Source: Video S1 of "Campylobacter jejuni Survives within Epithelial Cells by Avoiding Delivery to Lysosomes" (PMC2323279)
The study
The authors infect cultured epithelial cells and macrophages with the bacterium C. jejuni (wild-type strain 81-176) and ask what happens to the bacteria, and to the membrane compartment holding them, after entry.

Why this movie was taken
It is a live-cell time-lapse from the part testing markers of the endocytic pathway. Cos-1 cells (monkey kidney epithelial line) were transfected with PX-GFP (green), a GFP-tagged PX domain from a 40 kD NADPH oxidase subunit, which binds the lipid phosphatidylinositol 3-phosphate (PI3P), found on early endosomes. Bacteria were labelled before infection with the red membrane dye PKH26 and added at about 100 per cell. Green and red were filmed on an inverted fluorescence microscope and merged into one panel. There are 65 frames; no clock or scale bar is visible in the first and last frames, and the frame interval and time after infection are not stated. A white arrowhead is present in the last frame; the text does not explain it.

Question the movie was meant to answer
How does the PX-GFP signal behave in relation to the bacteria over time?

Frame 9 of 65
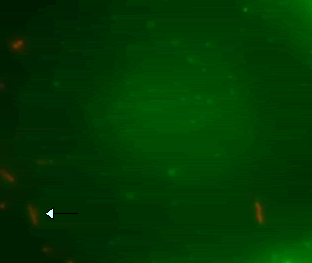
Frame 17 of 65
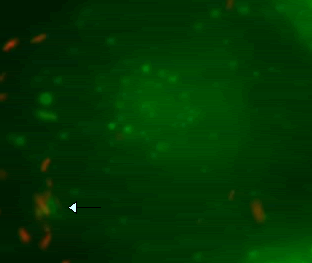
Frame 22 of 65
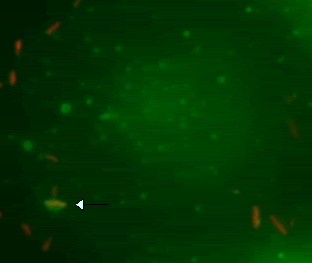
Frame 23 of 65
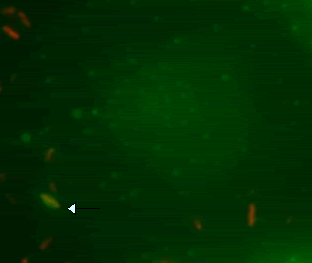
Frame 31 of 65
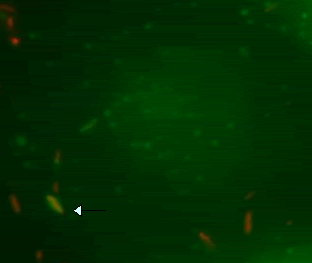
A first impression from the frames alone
A separate PI3P-positive vesicle docks at one pole of the rod and is replaced by a whole-length coat within about one frame. Seen: a faintly ring-like PX-GFP vesicle lies against one end of a rod that has no clear coat. It then disappears as PX-GFP spreads along the whole rod with a bulge on one side. Inference: a nascent phagosome could receive PI3P membrane by fusion, rather than only making PI3P in place, or the bacterium could enter a pre-existing macropinosome that then collapses around it. The early one-sided bulge would be leftover vesicle membrane. The weakly labelled rod also has a round PX-GFP compartment beside it when its coat appears, but that one stays separate, so the two bacteria may have gained PI3P by different routes.

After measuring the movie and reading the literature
Campylobacter may take over a neighbouring host vesicle
In one bacterium, a host lipid marker that had sat for nine frames in one or two round vesicles against the rod became a sleeve along the whole rod within one frame, which suggests, but does not prove, that the bacterium's compartment merged with or slipped into a vesicle that was already there.

First, what is missing: this is one event in the only PX-GFP movie, with no fluid dye, no inside/outside stain and no stated frame interval. Fusion is therefore not tested.

The question is how a bacterium entering an epithelial cell acquires the early-endosome lipid PI3P: made on its own compartment, or brought by membrane that already carries it.

What is seen is solid. A round PX-GFP vesicle touches the arrowed rod from frame 11, and by frames 16-19 two lobes flank its lower pole. Between frames 19 and 20 the lobes vanish and the rod is coated end to end. Green on the far half triples, and rises at least 2.6-fold in all 36 analysis settings. Green and red turn in opposite directions at that step and then turn together in 7 of 7 later pairs. A free rod has no corrected green, a nearby vesicle keeps its brightness, and the display step comes three frames later.

What it means is less certain. Total green changes little at the switch, but only loosely: the ratio runs 0.88-1.17 with settings, and later frames can be up to 29% brighter. Most marker was thus already present, with room for some new PI3P. The near half was green from frame 16, and the rod turns into an axis the green body already had. So merger of two compartments and a rod slipping into one that held its tip fit about equally. Contact alone is not enough: of 3 red rods seen touching a vesicle, 1 became coated. The mid-left rod was 72% overlapped at frame 27 and 0% at frame 30, while the arrowed rod stayed fully covered in 7 of 7 frames. The claim that two bacteria used different routes cannot be tested, as the weak rod is already coated when it appears.

One bacterium in Video S3, with flotillin-GFP, shows a related event: its small labelled compartment touches a ring and one ring then holds the rod. There the rod ends in a roomy ring, not a tight sleeve. The authors state that flotillin vesicles fused with the nascent vacuole, but describe S1 only as colocalisation. Figs 5, 7 and 9 show no PX-GFP fusion; Fig S3 could not be displayed.

Macropinosomes carrying PI3P are known to fuse with new phagosomes in Dictyostelium, and such fusion is cited for Salmonella but not detected for Shigella. What is left is one measured PI3P example in C. jejuni: a new case of a known kind.

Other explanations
1. Rod tip already inside one lobed or unsealed compartment, which it then slips fully into: about 30% (part of the 65%). For: near half green from frame 16, unchanged green area and shared axis. Against: green and red apart in frames 11-13.
2. PI3P made in place on the rod's own compartment while the vesicles leave focus: about 20%. For: post/pre total up to 1.29, unknown frame interval. Against: lobes lost and coat gained in one frame; neighbouring vesicle stays in focus.
3. Overlap in projection only: about 10%. For: it happens in this movie - the mid-left rod reaches 0.72 overlap at frame 27 and returns to 0.00 by frame 30. Against: the arrowed rod holds 1.00 for 7 of 7 frames (20-26) with green elongated along the rod.
4. Bleed, focus, display or splice artefact: about 5%; controls in checks speak against it.
The claim of different routes for two bacteria: cannot tell (0 of 1; the weak rod's coating is not seen).

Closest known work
Nearest: PMC2323279 (source, opened): same bacterium and cells; says flotillin-labelled empty vesicles fused with nascent bacterial vacuoles. Left as new: one PI3P-marked example, with timing and signal measured.
PMC13143211 (opened): in Dictyostelium, dextran-loaded macropinosomes dock and fuse with new phagosomes, and are competent at 2-8 min when they carry both PI(3)P and PI(3,5)P2. This covers the general idea with content mixing. Differs: amoeba, yeast prey, and phagosomal PI(3)P itself appears as a smooth ring.
PMC7485983 (opened): says macropinosomes can fuse with the early Salmonella compartment, citing Stevenin 2019 (PMC6931108, requested, not in the open collection); none detected for Shigella.
PMC4868309 (opened): Shigella with PI3P probe 2xFYVE-GFP; macropinosomes border the vacuole and PI3P surrounds it for 20-250 s; authors argue against fusion.
PMC3557275 (opened): C. jejuni in Caco-2 only rarely with EEA1 at 1, 5 and 24 h; fixed cells.
PMC3880046 (opened): disputes caveolae; not about this event.
PMC10309190 (opened): searched passages not found.

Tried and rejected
Against my own reading: exact conservation of signal (-8%) did not survive a change of settings as a precise figure (0.88-1.17) and is now a loose bound. The Video S3 areas and signals from a check (495/16932 to 427/14631) are withdrawn as evidence, because the thresholded object included a touching neighbour ring. Mask overlap does not single out 19->20. The mid-left rod was tested as a repeat and is a no-coat contact. Rotation mismatch before frame 20 is modest in some pairs (18->19: -5/-5 deg), so only the opposite turns at 19->20 and the joint turning afterwards are used.
Rejected artefacts: bleed, focus loss, display step, rod tilt. The 'two routes' claim: not testable.

